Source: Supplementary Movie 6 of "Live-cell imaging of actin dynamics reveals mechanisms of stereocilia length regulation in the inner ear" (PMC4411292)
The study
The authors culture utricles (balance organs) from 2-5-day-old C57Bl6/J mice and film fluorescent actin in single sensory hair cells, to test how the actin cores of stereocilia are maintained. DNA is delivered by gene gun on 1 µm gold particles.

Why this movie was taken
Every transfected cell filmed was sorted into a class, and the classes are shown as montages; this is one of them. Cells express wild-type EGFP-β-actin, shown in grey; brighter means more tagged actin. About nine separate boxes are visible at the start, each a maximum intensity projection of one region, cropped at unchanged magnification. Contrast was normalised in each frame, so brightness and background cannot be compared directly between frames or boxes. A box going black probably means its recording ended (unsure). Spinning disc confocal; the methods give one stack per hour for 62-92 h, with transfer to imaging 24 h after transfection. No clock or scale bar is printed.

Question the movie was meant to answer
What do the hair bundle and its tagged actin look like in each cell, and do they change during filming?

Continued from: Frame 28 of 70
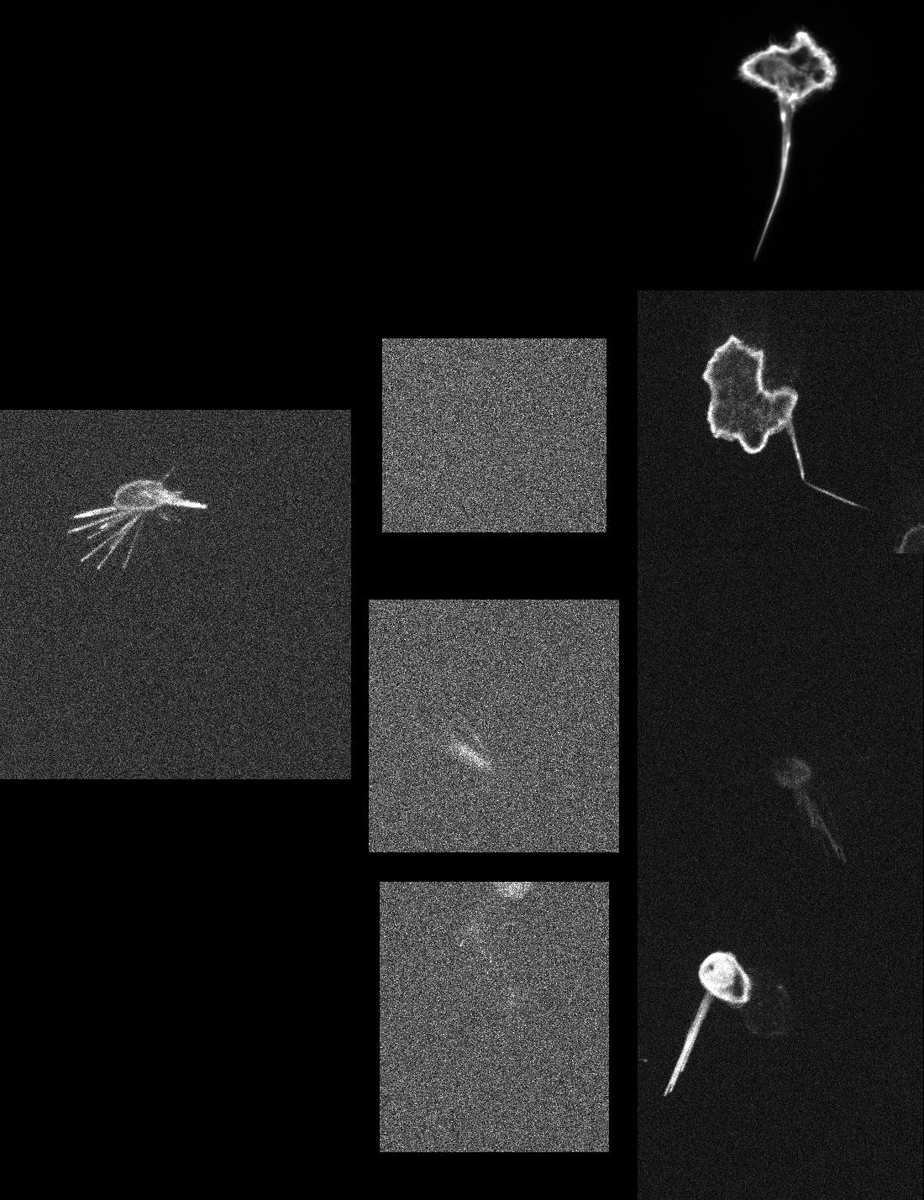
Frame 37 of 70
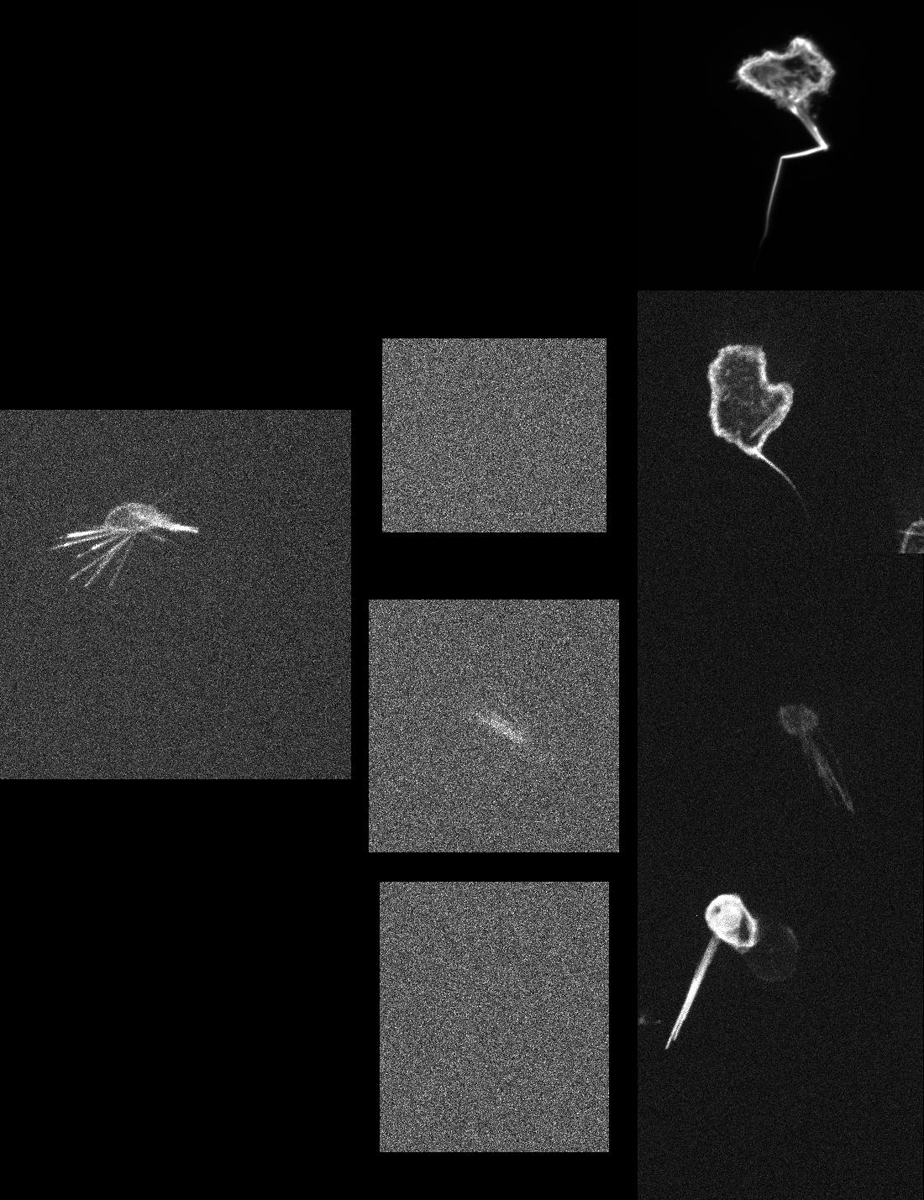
The jagged cells' long projections fold at discrete points over these nine hours, as stiff actin bundles do when they buckle. In the upper jagged cell, the smooth bow sharpens into one kink by frame 31, gains a second by about frame 33, and becomes a zigzag by frame 37. Its contour stays nearly constant while its end comes about a tenth closer to the cell, which fits compression between the cell and a held tip. Tagged actin runs through both corners, so crosslinked filaments have probably failed or slipped locally without full separation. Buckling combined with twisting of the actin core is known in filopodia (PMC8960877), though twist is not visible here.

In the lower jagged cell, the inner segment swings inward until it overlaps the cell, still visible as a rod inside the cortical outline. The projection has thus folded rather than shortened much, and the cell's outline has smoothed, suggesting cortical remodelling.

The single-shaft bundle lengthens by roughly another tenth and its dim neighbour also grows longer, without a change of angle, which supports continuing elongation. The splayed fan keeps its rod lengths. The lost middle cell's remnants vanish without recovery, supporting its loss.

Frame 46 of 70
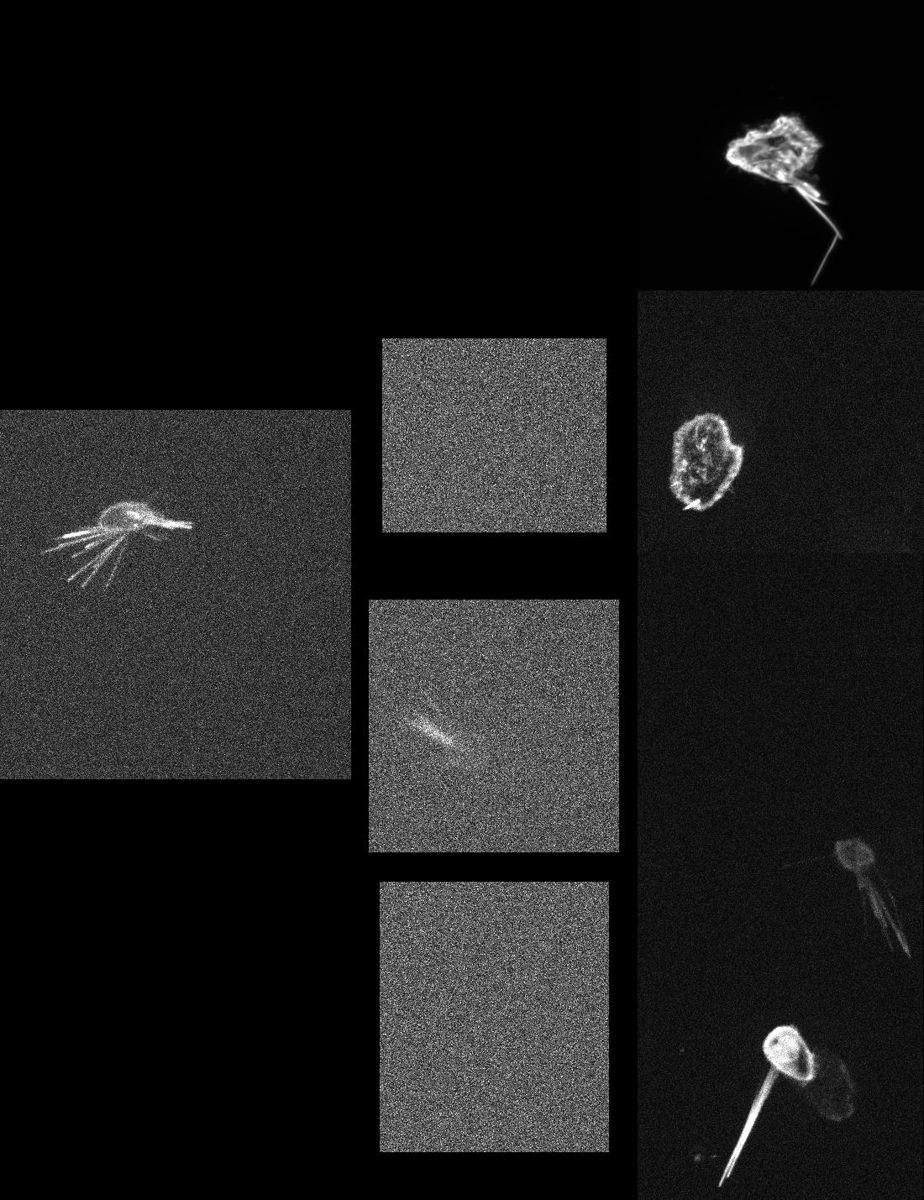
The lower jagged cell now loses its long projection: the tagged process is still long at frames 41-42, curves and shortens by frame 43, and is a bright stub at frames 45-46. Shortening over several hours suggests withdrawal, with actin disassembly or a pull into the cell, rather than one clean break, though folding over the cell could contribute. The outline becomes more compact while internal actin clumps become clearer, so cortical actin is probably being reorganised too.

In the upper jagged cell, the zigzag has collapsed by frame 39 into a short, thick spur with a thinner strand running beside it. The middle segment may have folded back along the inner one, doubling the actin there; a break cannot be excluded. The thin strand then bends again and persists.

The single-shaft bundle and its dim neighbour each lengthen only by several per cent, so the single shaft's elongation has slowed. The splayed fan keeps its rods; its belt drops out at frame 44 and is back by frame 46, which shows that a whole apex can leave the imaged depth without the cell being lost. The contrast suggests the jagged cells' processes lack the anchoring or cohesion of normal stereocilia.

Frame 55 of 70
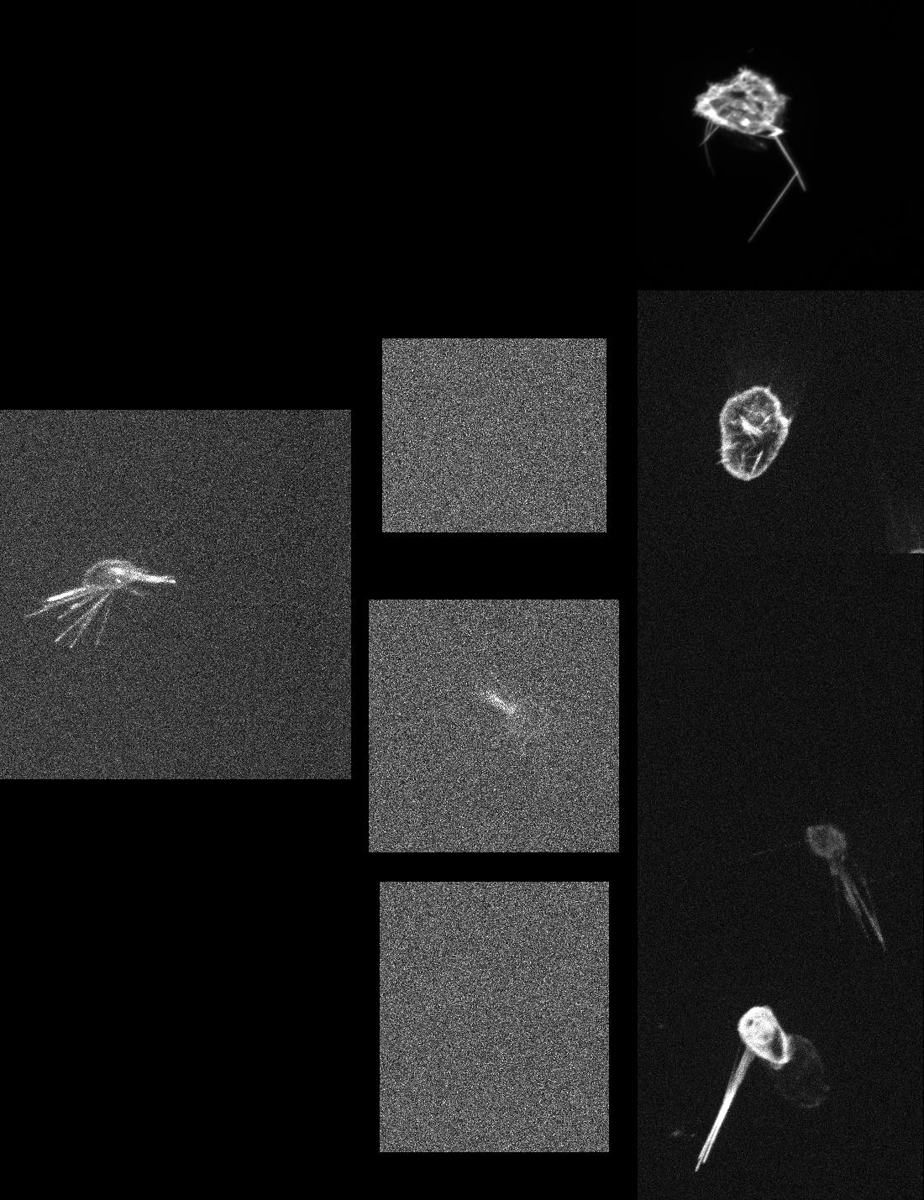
The two jagged cells keep remodelling their protrusive actin. In the lower one, the stub left by the withdrawn projection disappears and the cortex rounds into a smoother oval. Short straight rods and a bright central clump now lie within that outline, perhaps collapsed bundles in or over the cell.

In the upper one, the thick spur shrinks against the apex, while a thin process on the opposite side, only a short spike at first, becomes longer by frames 47-50 and is joined by others that curve. They are either newly extended or swung into view. The outer segment of its long projection swings around the corner, and the inner segment overshoots the junction. That suggests two rods crossing or a fractured core held by membrane, rather than one continuous bent core. The outer segment also looks longer, but tilt could explain this.

The single-shaft bundle gains only a few per cent, while its dim neighbour keeps lengthening and its rods spread apart, so any elongation now differs between the two. The splayed fan keeps its rods. The faintest bundle looks shorter after frame 48 with its apical ring in view; the abruptness and the visible ring favour tilt or focus over steady core loss.

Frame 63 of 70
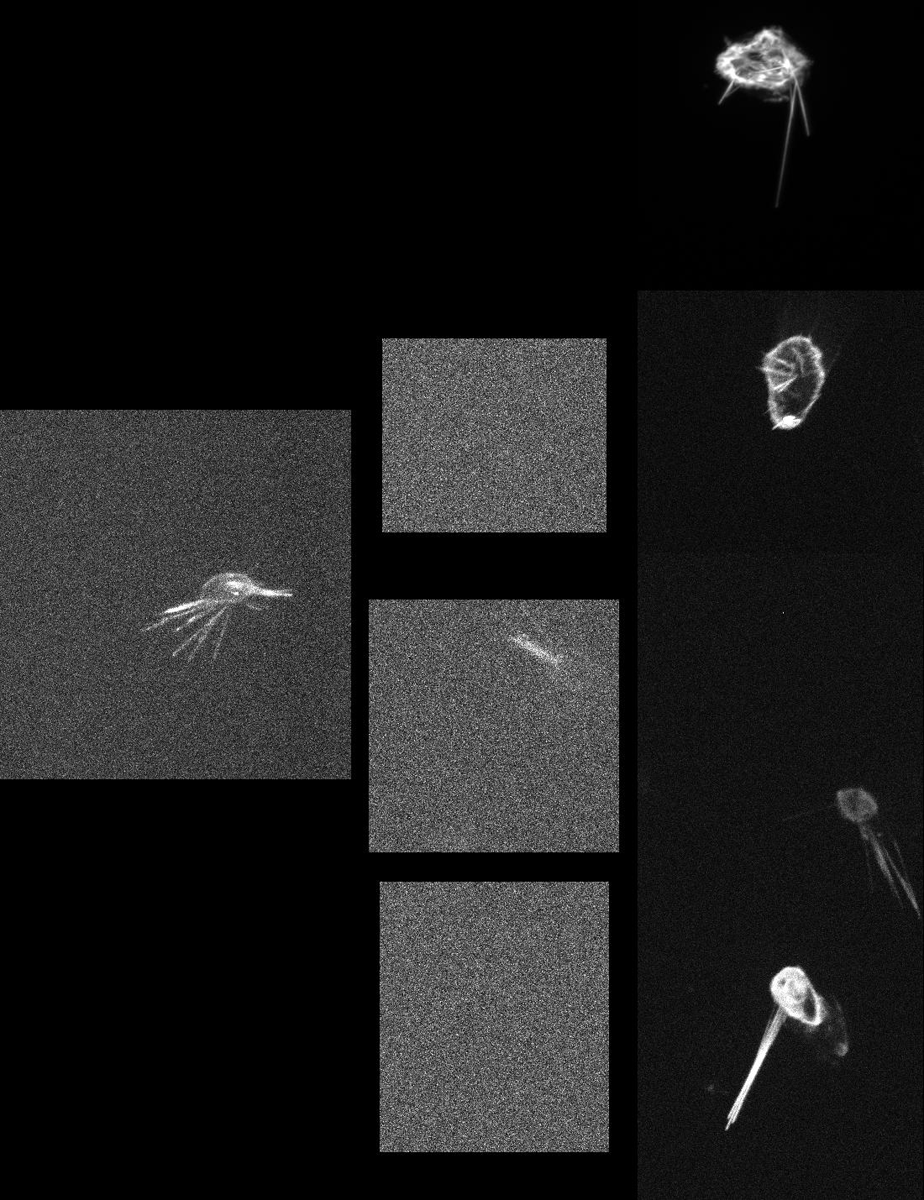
The upper jagged cell rearranges its two long processes, and they now look like separate actin rods crossing rather than one folded core. Their junction creeps along the inner rod until, by frame 63, both rods diverge from near the apex. The longer rod gains visible length mainly at its cell-facing end, while its tip stays at nearly the same distance from the cell. It may be sliding or growing along the inner rod, or a hidden part may be tilting into view. This weakens the reading of a single fractured core at this stage, although the earlier folding may be how the rods became separate.

The lower jagged cell moves its internal rods over hours: the central clump gives way to short, roughly parallel rods along one side, and another rod reaches one pole at frames 59-60, projects briefly, and becomes a bright clump there. Its actin architecture remains mobile.

The faintest bundle lengthens again, supporting tilt or focus over core loss. The splayed fan is unchanged despite a large drift. The single-shaft bundle no longer lengthens, so its elongation has reached a plateau, while its dim neighbour still gains slightly. The faint rounded body beside the single shaft's apex narrows, perhaps by tilting or contracting.

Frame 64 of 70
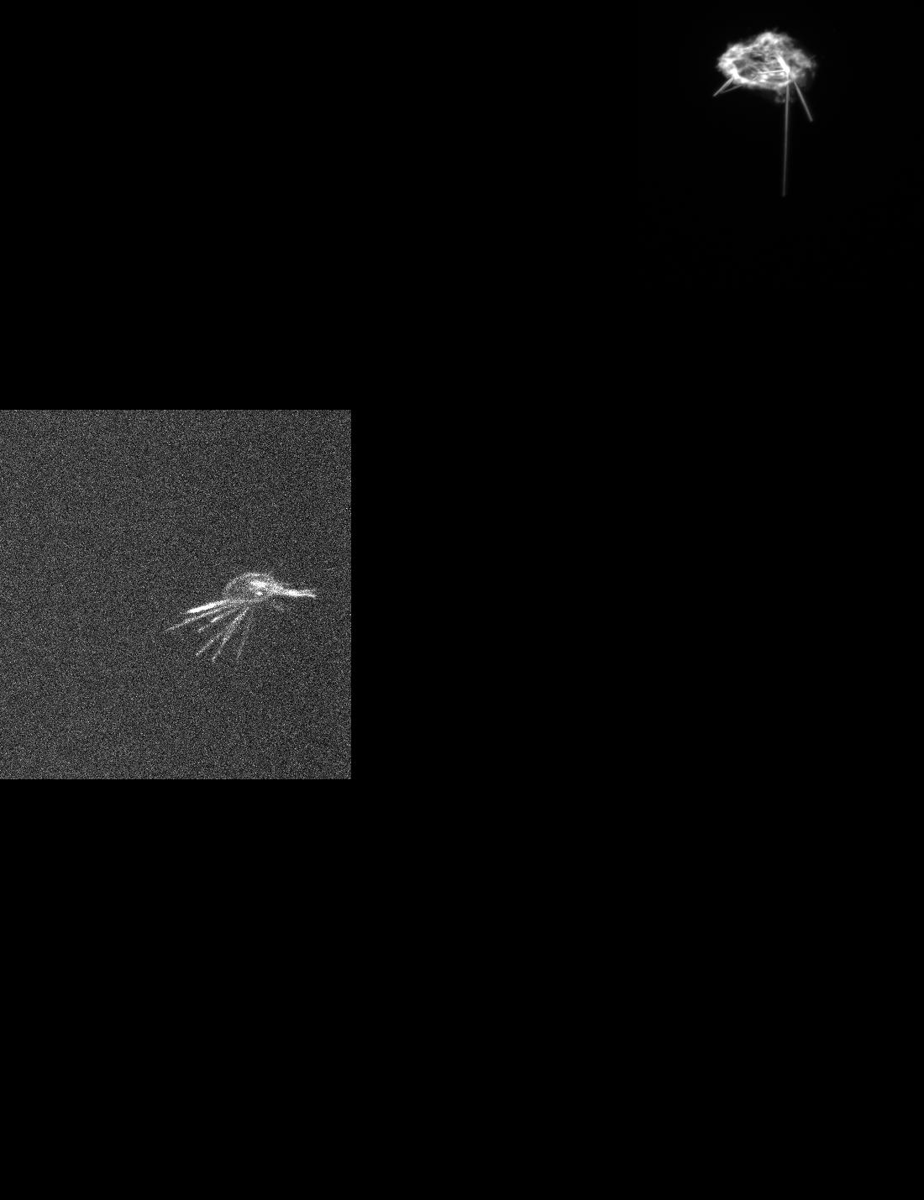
The two hair cells still recorded keep their actin architecture through this hour. The splayed fan moves by the same distance at its apex, at its separate rods and at the compact bundle on the opposite side. Lengths and angles barely change, again as expected of stiff cores carried by a drifting cell.

In the upper jagged cell, the long rod and its shorter companion both swing the same way and look slightly shorter, while the small processes on the other side of the apex spread outward. Probably the whole apex has tilted or turned, foreshortening its rods together, since independent disassembly would be less likely to affect several at once. The two long rods remain separate from near the apex, supporting the revised two-rod reading.

The lower jagged cell, single-shaft bundle, its dim neighbour and the faintest bundle were intact an hour ago. Their boxes go black together with fields already empty, so recording ended and their later fate is unknown.

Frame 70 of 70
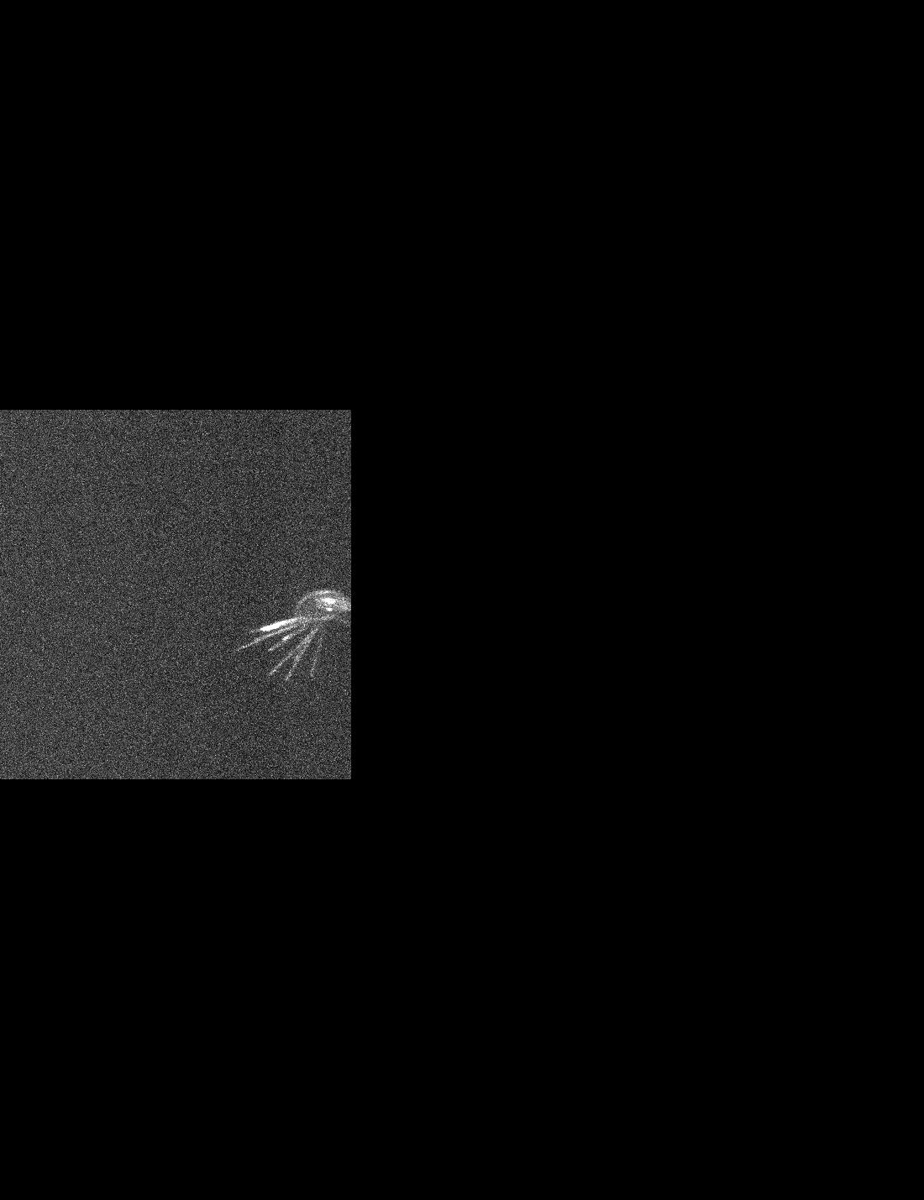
The upper jagged cell loses its protrusions and collapses, while the splayed hair cell keeps its bundle to the end. In the jagged cell, the long rod swings, then dims and shortens in projection over frames 64-67, and the smaller processes also recede. By frame 68 the rods are gone and the cortex has shrunk into a ragged cluster of actin clumps. Cortical collapse, probably from cell death, fits that last step better than ordinary turnover, though extrusion or a focus shift could contribute. My tilt reading of the first shortening is now less secure: withdrawal may already have begun. The box is black from frame 69, so the final fate is unknown.

The splayed cell drifts until the crop cuts off its opposite bundle, but its visible fan keeps its rod lengths and turns by only about five degrees. Across almost three days its rods have stayed distinct, with only modest changes in projected length. The fan has swung one way and partly back, so the cell or the rod bases can turn while the cores persist. This is consistent with static cores or balanced exchange; shape alone cannot separate these.

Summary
Hair cells support their stereocilia with crosslinked actin cores anchored in a cuticular plate. Here EGFP-β-actin was already in bundles, cortex or plate at the start, and hourly stacks (times from the stated interval) followed its pattern for about 69 h. One compact-bundled cell lost its signal at 3-4 h. Another shrank, clumped and vanished at 6-7 h. The rounded mass beside the lowest middle cell's apex, probably that cell's own body, lost its actin rods at about 14-16 h, and belt, plate and rods disappeared together at 27 h; death or shedding is likely.

Two hair cells changed by lengthening: the single-shaft bundle gained about 65% beyond the apex in roughly 54 h and then stopped, and its dim neighbour lengthened too. The lower splayed cell kept distinct rods to the end, although its fan swung by about 20 degrees as a unit between frames 5 and 17 and partly back later. Two jagged cells behaved differently. The lower withdrew its long process at about 41-45 h and rounded up. The upper drew out, buckled and rearranged its long process, then collapsed by 67 h. Other bundles still recorded persisted until their boxes went black after 62 h.

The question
The movie partly answers it. Bundles differ widely: compact, splayed or a single tight shaft, with two jagged cells bearing long processes (frame 1). Tagged actin often runs along shafts, with an outer-end bias in some bundles and not others. Most recognisable bundles keep their organisation while their cell survives, but two elongate (frames 1-55), the jagged cells change greatly (frames 18-68) and several cells are lost abruptly (frames 4-8, 28). Lasting shape does not reveal turnover: balanced exchange would look the same, and per-frame contrast normalisation prevents following actin amount. Abrupt losses could include focus shifts: the splayed cell's apex drops out at frame 44 and returns. Blank boxes say nothing about fate; the upper splayed cell, black here after frame 18, is recorded to at least frame 62 in the authors' montage of damaged cells, where part of it fades and reappears.

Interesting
First, the single-shaft bundle grows steadily at an almost constant angle, while its apex does not shorten along the bundle axis, and the lowest middle bundle shows no lengthening over frames 10-27 by a similar measure. Neonatal stereocilia growth is the likeliest explanation, with tilt less likely. Confidence is moderate; measuring rods in 3D with a membrane marker would test it.

Second, the jagged cells lack a clear plate and staircase, and their processes hinge, buckle, cross and withdraw. In the upper one the process lengthened while its tip stayed nearly still, then kinked as its ends came closer, as a compressed actin bundle would. Similar cells appear in the authors' montages of damaged cells and of cells classed as forming stereocilia. They may be injured hair cells, or supporting or immature cells with protrusions. The behaviour is clear, the identity uncertain; staining the same cells for myosin VIIa, Sox2 and espin would help.

Third, the splayed cell's separated rods persist for days, so core stability may not require bundle cohesion. Confidence is moderate, from one long recording. Staining for link proteins such as cadherin-23, or cutting links with a calcium chelator before imaging, would test whether links are missing and whether cores need them.

